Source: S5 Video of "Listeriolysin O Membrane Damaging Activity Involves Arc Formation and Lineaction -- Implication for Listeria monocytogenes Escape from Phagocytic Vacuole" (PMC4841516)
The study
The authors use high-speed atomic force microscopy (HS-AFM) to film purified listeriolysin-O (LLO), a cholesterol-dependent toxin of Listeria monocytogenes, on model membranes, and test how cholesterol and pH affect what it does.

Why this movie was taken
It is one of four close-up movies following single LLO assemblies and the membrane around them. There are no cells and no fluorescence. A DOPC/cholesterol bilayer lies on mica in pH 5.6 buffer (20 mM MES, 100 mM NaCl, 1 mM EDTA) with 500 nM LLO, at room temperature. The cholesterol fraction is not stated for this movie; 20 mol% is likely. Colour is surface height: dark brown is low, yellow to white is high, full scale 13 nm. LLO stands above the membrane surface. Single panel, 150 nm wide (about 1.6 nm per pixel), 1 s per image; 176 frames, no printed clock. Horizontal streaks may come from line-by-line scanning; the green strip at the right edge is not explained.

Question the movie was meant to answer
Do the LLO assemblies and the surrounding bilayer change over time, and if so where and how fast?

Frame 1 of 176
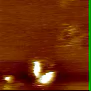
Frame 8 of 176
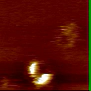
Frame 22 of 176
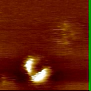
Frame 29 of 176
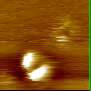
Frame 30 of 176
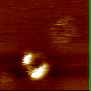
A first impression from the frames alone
The low ring-like outline may exist before the arc collapses, so the collapse may uncover an existing edge and not create it. Faint grainy material already lies on the concave side in frame 1, and traces running from the upper arc's free end toward the lower arc are visible in frames 26-31. After the collapse (frames 41, 56, 91, 95), a broken outline about 40-45 nm across meets both ends of the survivor, close to the size of the ring loosely outlined by two arcs plus low material in frame 30. Incomplete arcs are known to be able to share a pore with a free lipid edge. The inference is that both arcs lined an already disturbed area and the lost arc's side reverted to a low edge. This differs from the main reading that collapse itself opens the bilayer, and if right it means that a tall arc can sit on the rim of a defect.

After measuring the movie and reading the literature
Faint patch beside toxin arcs predates one's collapse
In one filmed event, a faint raised patch already lay between two tall toxin arcs before one of them dropped, and the drop roughly doubled it into a clear ring outline; whether the membrane there was already damaged was not tested.

The main limit comes first: nothing in this film tests whether the bilayer was open before the arc dropped, and the movies gave no clean arc that lacks the feature. The finding is one event, with one similar event in S4.

Two tall listeriolysin arcs sit side by side for 36 frames. The upper arc then drops, and a low grainy ring appears attached to the survivor. Does the drop make the ring or uncover it?

Material was there beforehand. At equal distance from tall bodies, the concave side stood 0.7-0.8 nm above the convex side in 30 of 30 frames and was rougher in 29 of 30. My first test on the outline itself was confounded, because outline pixels lay closer to the tall arcs, and distance alone gives a contrast as large on the convex side. After subtracting the height expected from distance, 0.4-0.6 nm remained on the outline (26 of 30 and 29 of 30 frames with the two controls), and almost none beside it. Adding the flanks of both arcs still left 0.5-0.6 nm in 27 of 28 frames.

The drop did more than uncover. The residual height doubled, from about 0.6 to 1.2 nm, and roughness doubled as well. Frame 37 caught the change mid-scan. Before the drop there was a filled patch and not a ring; the hole and the full outline came after, and the left side lies where the lost arc had stood.

Some results go against the reading. A window mostly outside the outline showed no rise. A freshly built arc in S2 had the inside excess at 4-6 pixels in 8 of 10 frames, though not at 6-8 pixels (2 of 7), and the S4 C-shaped arc had it too. The patch may therefore be common inside arcs, and a tip caught between two walls is weakened but not excluded.

In S4 a V-shaped pair has a low band across its mouth that keeps nearly the same height when the arcs drop and a low ring remains.

The source paper shows this scene in Fig 2f, says defects occur inside the arc once LLO is in the membrane, and notes that the prepore-edged perimeter does not propagate. Fig 7 draws openings only after the pore state. It does not discuss a patch before collapse. The nearest paper opened, from 2015, already found tall LLO arcs as part of rings whose lumen reached mica. Streptolysin O prepores have a raised centre, but it falls on insertion. What is left is a time order in one event: a modest new case, cause and membrane state unknown.

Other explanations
A. The collapse alone makes the outline (about 15%). For: height and roughness double within about one scan, and the ring with a hole is seen only afterwards. Against: distance-corrected residual before collapse in 26-29 of 30 frames.
B. Imaging effect of concave geometry: tip caught between two walls, feedback trails, row flattening (about 20%). For: the patch lies close to tall bodies; fresh and C-shaped arcs in other movies show an inside excess too; rows near tall bodies are depressed; raw on-off contrast was fully explainable by distance. Against: left and right convex controls both lack it, and adding the two flanks leaves 0.5-0.6 nm (27/28 frames). A tip touching two walls at once is not simply additive, so this is weakened, not excluded.
C. Membrane pulled up inside a prepore, as proposed for streptolysin O. A possible identity of the patch, not a separate probability. For: raised before insertion. Against: in SLO the height falls on insertion; here it rises.
D. Loosely held LLO on intact bilayer. Also an identity of the patch; not separable from this film.

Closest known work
Nearest: PMC5381700 (opened), LLO at pH 5.5. In 40-50% of oligomers, arc-shaped parts 10-11 nm tall form part of circular structures, and the tip reached mica in the lumen. Same: tall LLO arc on the rim of a real hole, so that part of the finding is known. Differs: not a before-and-after order at a collapse.
PMC9884259 (opened): SLO HS-AFM; insertion spreads along the oligomer; prepore centre raised 3.3 nm (2-3 nm in movies), falling to about -1 to 1 nm. Same: raised interior before insertion. Differs: opposite change.
PMC4381977 (opened): suilysin arcs perforate with an unsealed lipid edge; interlocked arcs form larger pores. Same geometry, no pre-collapse patch in the passages read.
PMC4043118 (found by search, not opened): incomplete pneumolysin oligomers form pores.
Left as new: only the time order, one event in S5 with one similar in S4.

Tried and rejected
Row-median flattening made a dark halo and hid the feature. A moving rim window gave mixed signs before collapse (9 of 28 positive) and a large jump at frame 37; its pixels shift with the tall mask. A first fixed window lay mostly outside the outline and went against the reading: relative excess fell from about 0.43-0.47 to 0.04-0.16 nm and roughness did not change (p=0.77), although the height pattern before and after correlated (partial rho 0.57). The raw on-off contrast was confounded by distance and was replaced by the distance-corrected test. Gradual growth before collapse is not supported: height trend p=0.11 (roughness rho 0.42, p=0.02), residual flat at 0.56, 0.42, 0.64.

